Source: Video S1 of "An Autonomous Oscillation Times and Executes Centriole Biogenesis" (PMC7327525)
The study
The authors film living syncytial Drosophila embryos, in which many nuclei and centrioles share one cytoplasm, and combine imaging, genetics and mathematical modelling to ask how the kinase Plk4, the master regulator of centriole biogenesis, relates to the timing of centriole duplication.

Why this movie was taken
It is part of the basic description of Plk4 at centrioles in otherwise unperturbed embryos. The embryo carries two copies of Plk4-mNeonGreen, expressed from the Plk4 promoter in a Plk4 mutant background, so the tagged protein replaces the normal one. There is a single greyscale panel; the small bright spots are Plk4-mNeonGreen at centrioles. Spinning-disk confocal, maximum-intensity projection, corrected for photobleaching but not background subtracted. One image every 30 s, from 00:00 to 38:30 (min:s, top left), covering nuclear cycles 11 to 13; the cycle and stage are printed at bottom left. Scale bar 10 µm.

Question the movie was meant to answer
How does the amount of Plk4 at the centrioles behave over time, and how, if at all, does it relate to the stage and number of the nuclear cycle?

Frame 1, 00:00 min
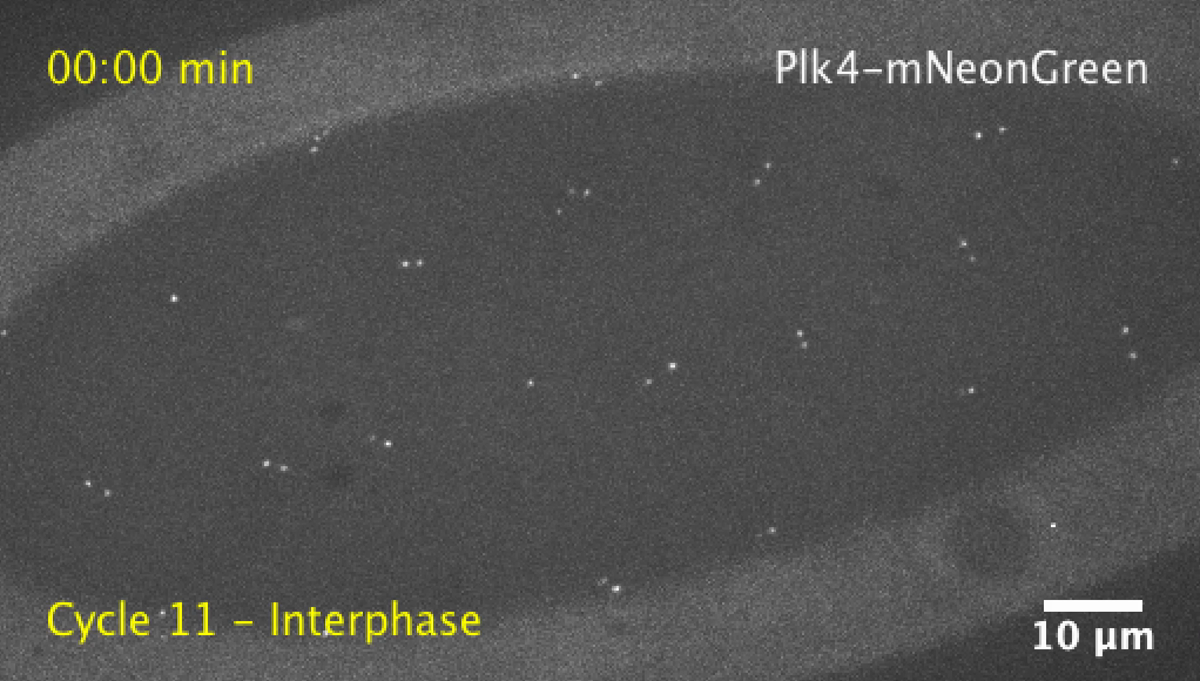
In this syncytial fly embryo, nuclei divide in near synchrony in one shared cytoplasm, with each nucleus accompanied by centrioles that must duplicate once per cycle. From other work, Plk4 is recruited to the mother centriole by Asterless, concentrates at one site on its side, and phosphorylates Ana2 so that Sas-6 can build the new cartwheel. Plk4 is scarce, and its autophosphorylation promotes its own destruction, so its centriolar level could either follow the cell cycle or have a rhythm of its own. Because the tagged kinase replaces the normal one, spot brightness reports how much Plk4 each centriole holds through cycles 11 to 13.

The embryo is now in cycle 11 interphase, and its centrioles already carry detectable Plk4. Many spots lie in pairs about 1.5–2.5 µm apart, probably the old mother and its former daughter separating after the last mitosis, each now able to template a new centriole. Partners often differ in brightness, so Plk4 loading is unequal; the older centriole may hold more, but age is not marked here. The even cytoplasmic haze cannot be read as soluble Plk4, since background was not subtracted. One frame cannot show whether Plk4 is rising or falling.

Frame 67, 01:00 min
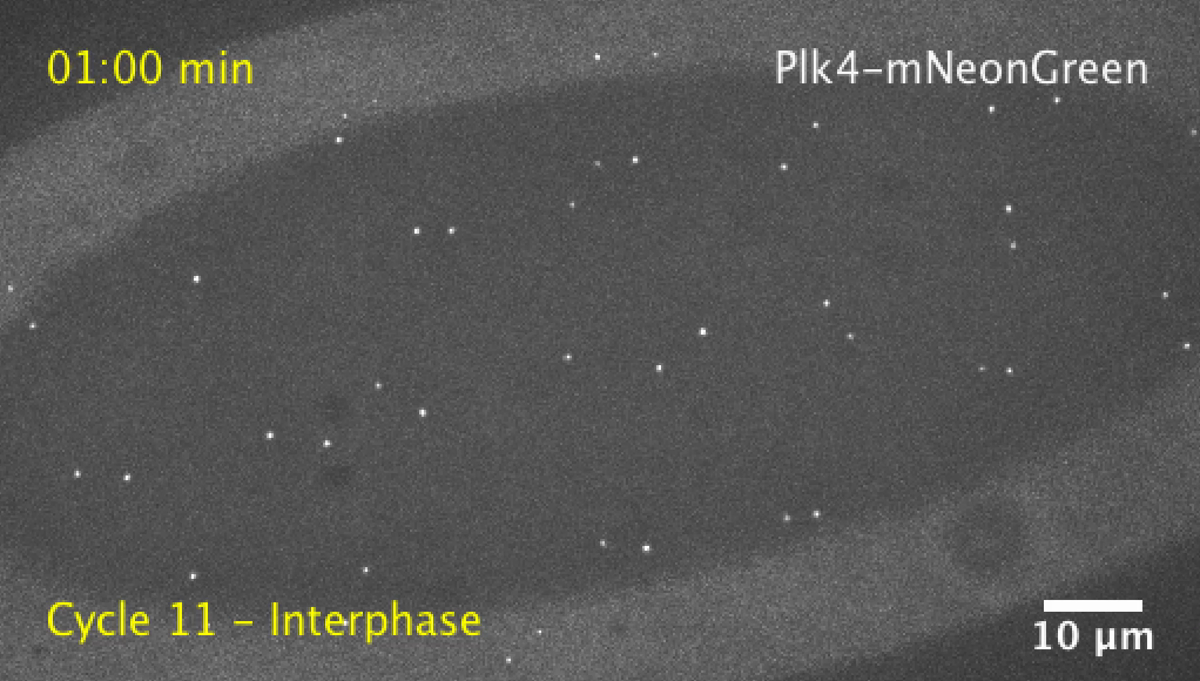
The centrioles are loading more Plk4 early in cycle 11 interphase while the centrosomes of each pair move apart. Many spots brighten over this minute, including several that were the fainter member of a pair. Moving into focus could brighten a few, but a rise across the field points to recruitment outpacing loss, as expected if Plk4 loads ahead of or during cartwheel assembly. Partners remain unequal in several pairs, so the centrioles do not all carry the same amount even as both gain Plk4.

Spacing within pairs grows from about 1–3 µm to 3–6 µm, which supports the earlier reading of them as separating partners. In other work, dynein and the growing asters move centrosomes around the nuclear envelope toward opposite sides; neither is labelled here. The pairs also drift together by a few micrometres while the embryo outline stays put, probably a cortical flow after mitosis.

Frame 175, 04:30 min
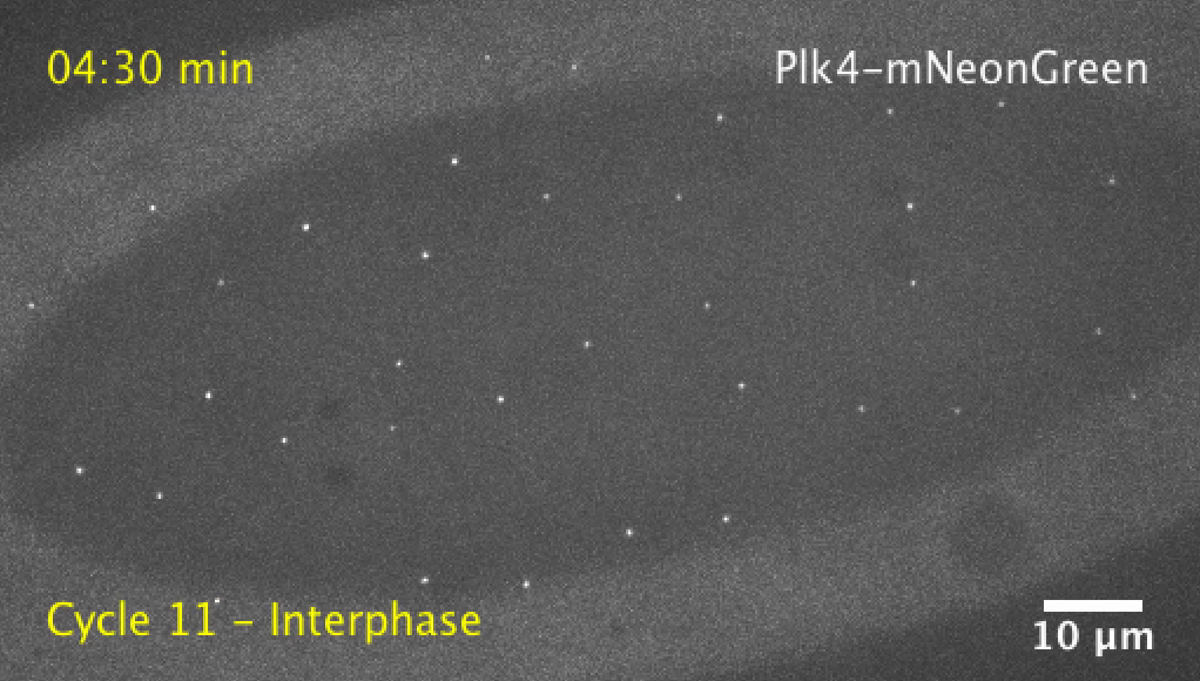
The centrioles pass through a peak of Plk4 and then begin to lose it, all within cycle 11 interphase. The early loading carries on to a high at about 02:30–03:00, then by 04:00–04:30 most centrioles have dimmed while the cytoplasmic signal stays similar. The fall therefore precedes labelled mitosis, so entry into mitosis is not needed to start it. The loss is uneven: in one pair that had loaded almost equally, one centriole has fallen to less than half its partner's level by 04:30, while the partner is still near its high. Bleaching has been corrected, and a focus shift alone would poorly explain such a widespread decline. Probably, active Plk4 autophosphorylates and weakens its own binding to Asterless, so release outpaces recruitment; its turnover is not shown here.

Centrosome partners move to roughly 8–10 µm apart, quickly until about 02:30 and then more slowly, as expected when they near opposite sides of the nuclei. The pairs also turn back from their first drift and travel together some 10–17 µm along the embryo's long axis toward the narrow end. This reversal of direction strengthens the case for a cortical flow that runs out and then returns.

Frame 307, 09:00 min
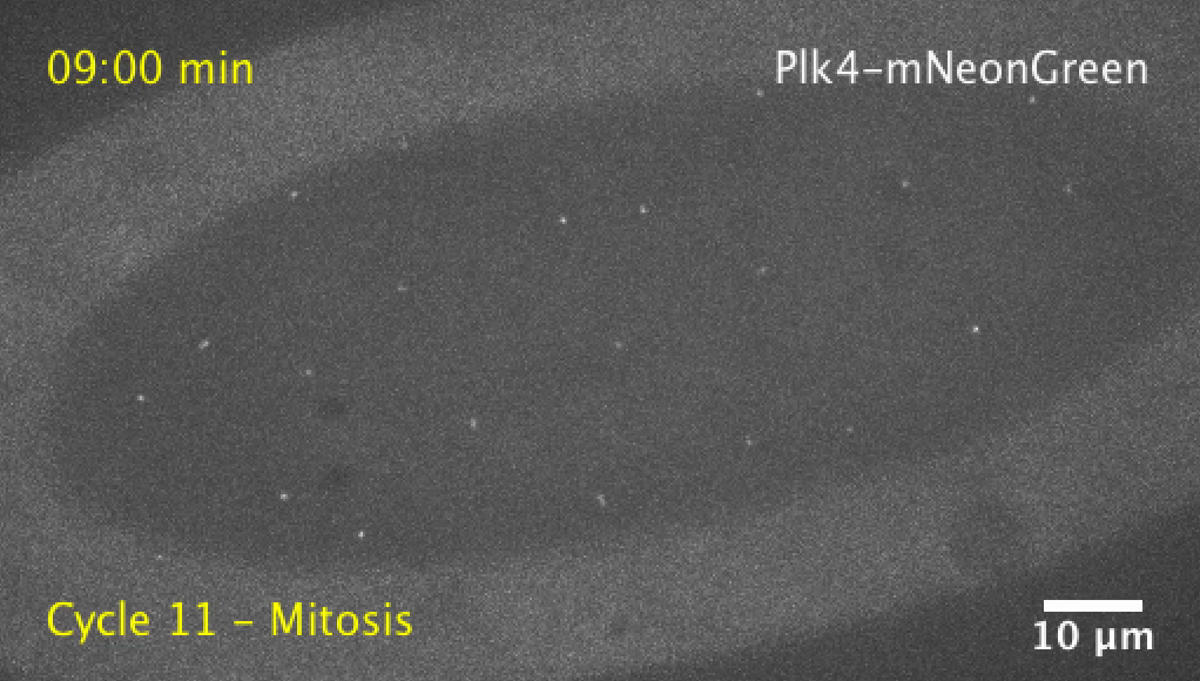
The centrioles empty of Plk4 as cycle 11 interphase ends, hold little through mitotic entry, and by 09:00 several appear to be reloading. The decline continues through 05:00–06:30, and many centrioles then fade into the cytoplasmic haze, more likely below detection than lost. Levels are lowest around 07:30–08:00, so mitosis begins with most Plk4 already gone, in line with its role in starting the daughter earlier. The small rise at 09:00 comes while the embryo is still labelled mitotic, so recruitment probably resumes before the next interphase; later frames must confirm this.

The likely partners of one traceable pair move from about 9 µm apart to 13–14 µm by 07:30–08:00, then to about 17 µm at 09:00, consistent with anaphase spindle elongation. A few spots have become elongated at 09:00, probably mother and daughter disengaging at the spindle poles, which would give each a fresh chance to recruit Plk4; movement during image capture could mimic this.

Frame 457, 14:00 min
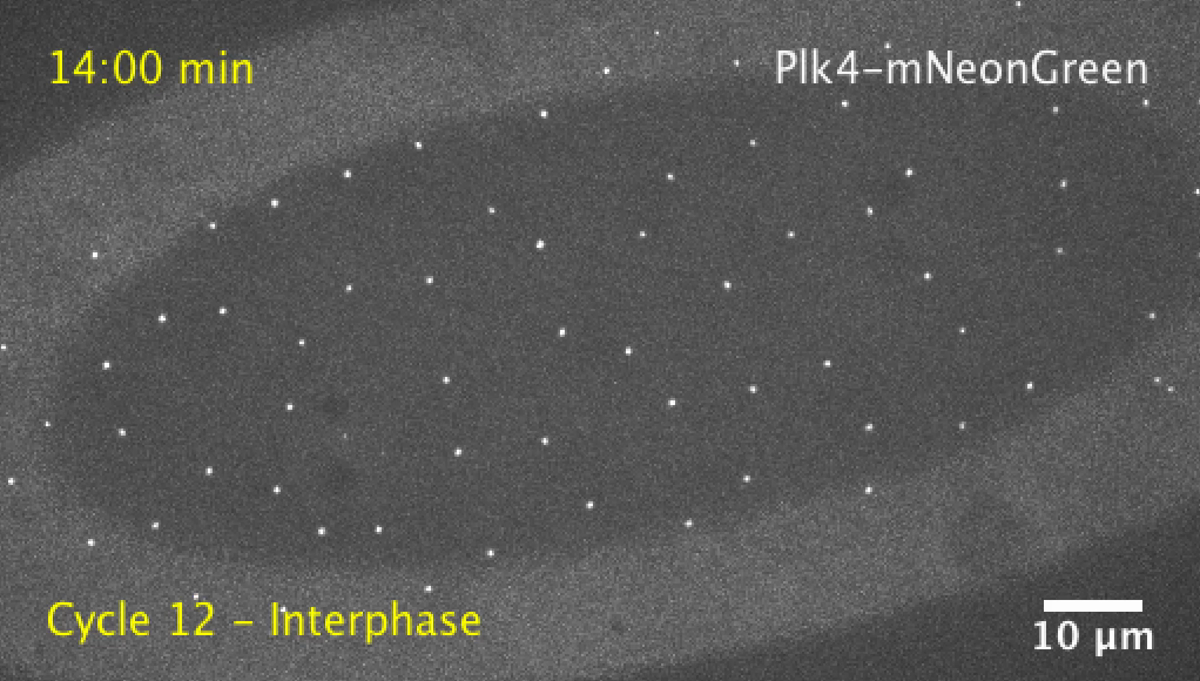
The centrioles disengage and reload with Plk4, starting a second wave that spans the mitotic exit of cycle 11 and carries into cycle 12 interphase. The elongated spots resolve into two from 09:30 and are clear doublets by 10:30, so real mother–daughter separation is now better supported than motion blur. Both members brighten while the embryo is still labelled mitotic, confirming that recruitment resumes before interphase. Plk4 keeps rising to a high at about 13:00–13:30 and is still near it at 14:00, with no field-wide decline yet.

Several faint partners catch up, leaving many pairs nearly equal. Probably the former daughters have matured and acquired enough Asterless to recruit Plk4; in other fly embryos, daughters first take up Asterless once they separate from their mothers at the end of mitosis (PMC4046630). Asterless is not shown here. Each can then template a new centriole.

Followed pairs part from about 1–2 µm at 10:30 to 3–6 µm at 12:00 and 6–8 µm at 14:00, as centrosomes again move apart. The repeated rise fits either a cell-cycle-driven rhythm or a Plk4 oscillator normally coordinated with it; this movie cannot separate them.

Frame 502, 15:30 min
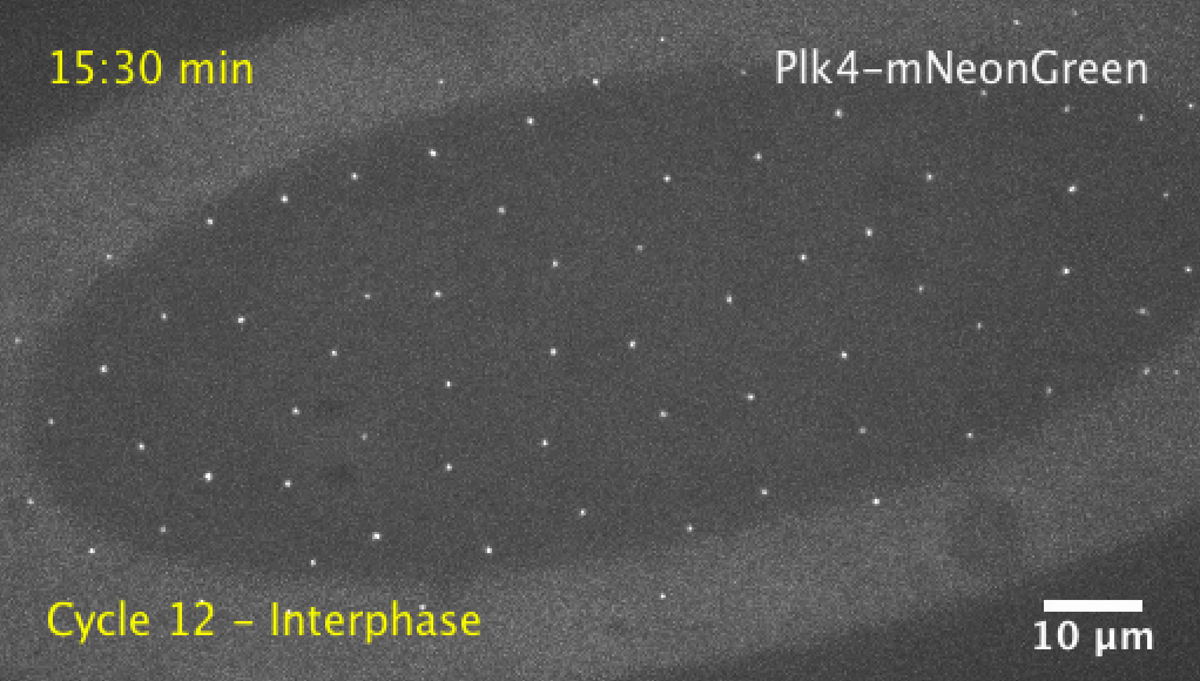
The centrioles leave their second high and start losing Plk4, again while the embryo is still in interphase. Most still hold high Plk4 at 14:30, some weaken by 15:00, and by 15:30 dimming is widespread while the cytoplasmic signal stays similar. This repeats the order seen in cycle 11, so two successive cycles now show the decline starting before labelled mitosis. It fits a recruitment step that ends itself, probably as active Plk4 promotes its own release, but an interphase cell-cycle signal could do the same.

The loss is again uneven: one member of a previously well-matched pair is now clearly fainter, so near-equal loading does not guarantee equal timing of release. Between regions, however, the fall begins together. Centrioles toward the wider part of the embryo in view are fainter throughout, perhaps because they lie deeper, but lose a similar share of their Plk4 over the same minute. The stagger is therefore between individual centrioles, with no sign here of a wave crossing the embryo.

Followed partners part only from about 7 µm to 8 µm, so centrosome separation is slowing as it did in cycle 11.

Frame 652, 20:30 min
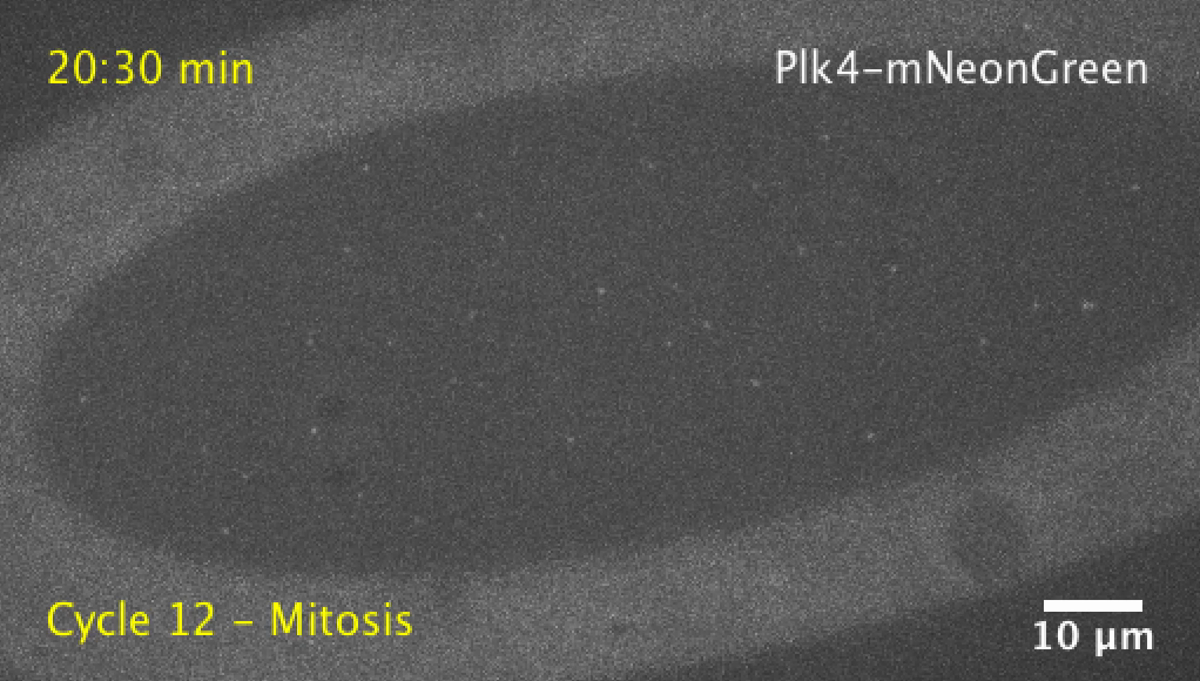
The centrioles shed nearly all their remaining Plk4 as cycle 12 interphase ends and mitosis proceeds, completing a second wave of loading and loss. Release is clear through 16:00–17:00, before labelled mitosis. It continues past 18:00, and by 19:30–20:30 most centrioles are barely above the cytoplasmic haze or undetectable, though probably still present. Mitosis therefore does not start the fall, but it could still help finish it.

Release timing differs between individual centrioles. One of the brightest at 15:30 is already faint at 18:00, while a nearby, less bright one holds clear Plk4 until about 18:30. The starting load alone does not set when Plk4 leaves, so local activity or Asterless binding probably matters too.

From peak to trough, the decline takes roughly 7 min, against about 5 min in cycle 11. The Plk4 rhythm thus seems to slow as the nuclear cycles lengthen. One close doublet at 20:30 was already resolvable at 16:00, in interphase, so it does not mark a mitotic disengagement; it may be two centrioles overlapping in depth. No field-wide reloading has begun.

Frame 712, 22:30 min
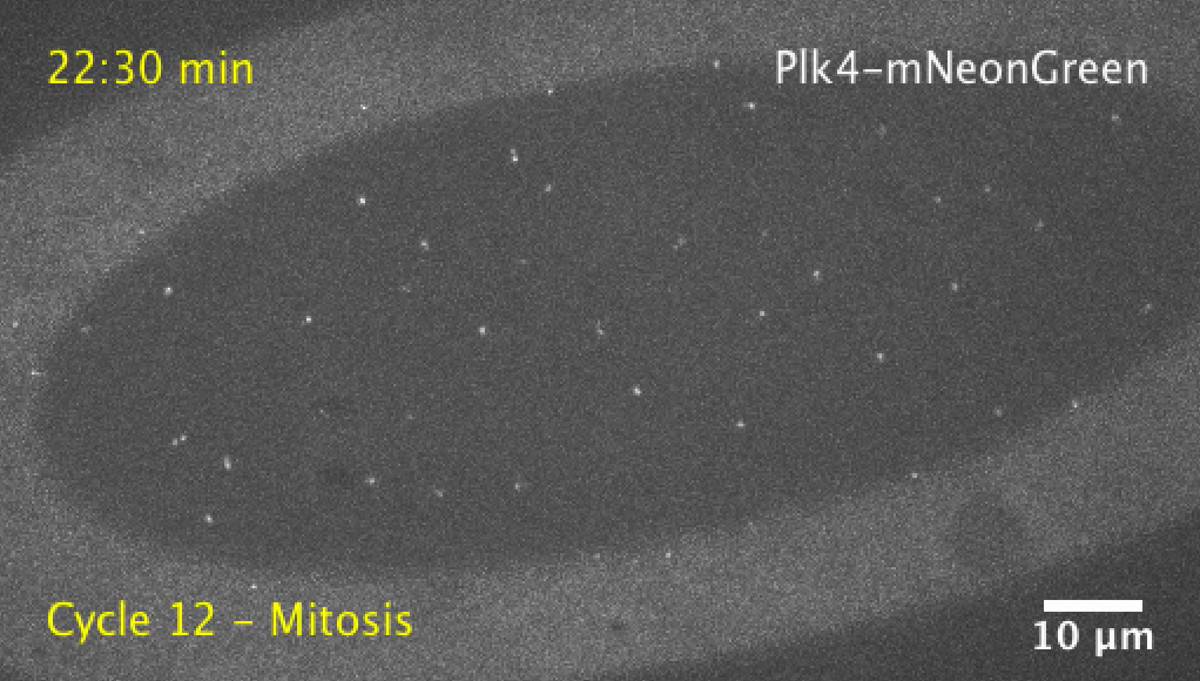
The centrioles are refilling with Plk4 before cycle 12 mitosis ends, so a third wave of recruitment is beginning. They remain near the trough at 21:00, several brighten by 21:30, and by 22:30 many hold clear Plk4 while the cytoplasmic signal stays similar. This repeats the late-mitotic restart in cycle 11. The return of many centrioles supports the earlier view that they had fallen below detection rather than disappeared.

A few centrioles now form close doublets about 1 µm apart or elongated spots, probably mothers and daughters disengaging. Falling Cdk1 activity in late mitosis could license both disengagement and recruitment, but neither Cdk1 nor Asterless is shown.

Successive troughs lie roughly 13 min apart, at about 08:00 and 21:00, giving one Plk4 wave per nuclear cycle. Reloading looks stronger toward the narrow end of the region in view. Those centrioles showed no lead when Plk4 was falling, so any head start is specific to this restart; depth may also contribute, because centrioles toward the wider part already looked fainter at the cycle 12 peak.

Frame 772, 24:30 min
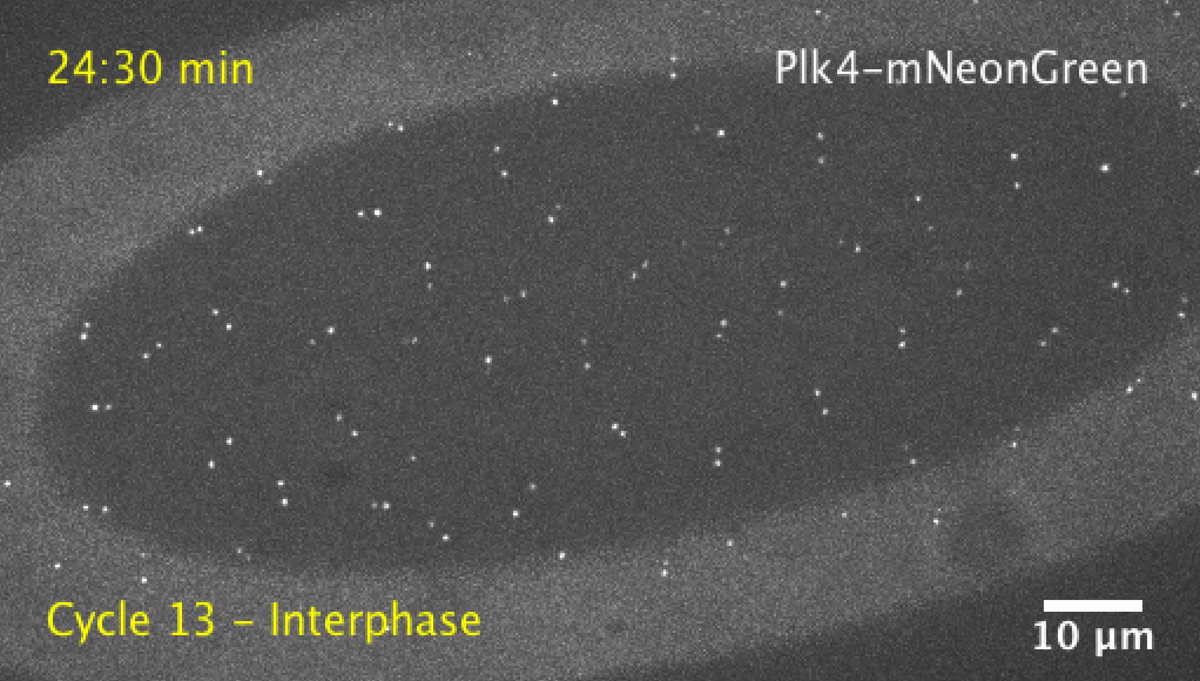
The centrioles finish disengaging and keep loading Plk4 as the embryo passes from cycle 12 mitosis into cycle 13 interphase. Single or elongated spots resolve into doublets by 23:00–23:30, and most visible centrioles are paired by 24:30. The higher number of spots therefore reflects separation of existing mothers and daughters, plus recovery above detection, rather than new duplication.

Many centrioles brighten from 22:30 to 24:30 with no obvious break at the interphase label, so recruitment continues across mitotic exit. Several partners load unequally, possibly because newly converted daughters carry less Asterless, which is not shown. The wider part of the embryo now also has bright centrioles, so the narrow end's lead was brief.

One followed pair parts from about 1 µm at 23:00 to 3.3 µm at 24:30, while another reaches only about 1 µm and one bright spot stays unresolved. Centrosome separation probably starts at slightly different times, although partners stacked in depth would also look closer in projection.

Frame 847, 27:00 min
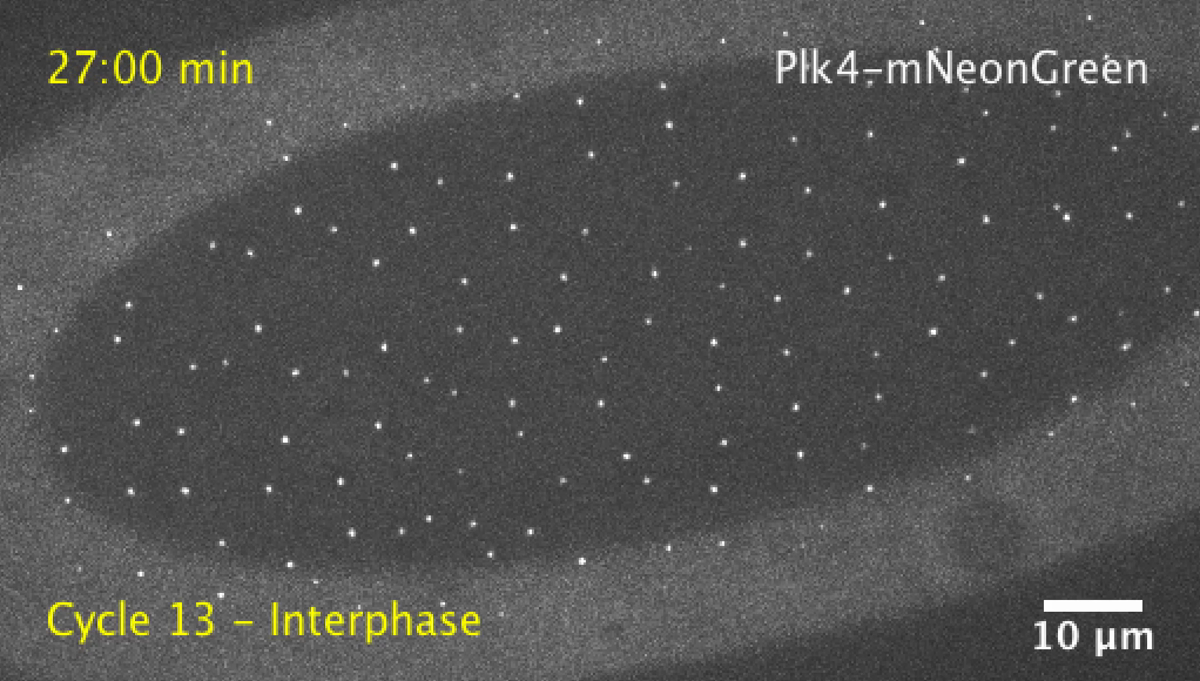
The centrioles keep loading Plk4 through early cycle 13 interphase, and most now hold a high level with no field-wide decline. Many spots brighten from 24:30 to about 26:30 and remain strong at 27:00, so recruitment still matches or exceeds release. Several faint partners catch up, though some pairs stay unequal, much as in cycle 12. Plk4 is still high 6 min after the 21:00 trough, while cycle 12 peaked about 5 min after its own; this hints at a longer loading phase, but the peak is not yet defined.

Centrosomes spread until pairs are hard to tell apart. One pair near the narrow end parts from 2.9 to 4.2 µm by 25:00, then slows to 5.3 µm, while a closer pair widens steadily from 1.3 to 4.5 µm. Late starters thus nearly catch up, as expected if separation begins at slightly different times. Pairs there also drift 5–6 µm away from that end, probably another cortical flow after mitosis.

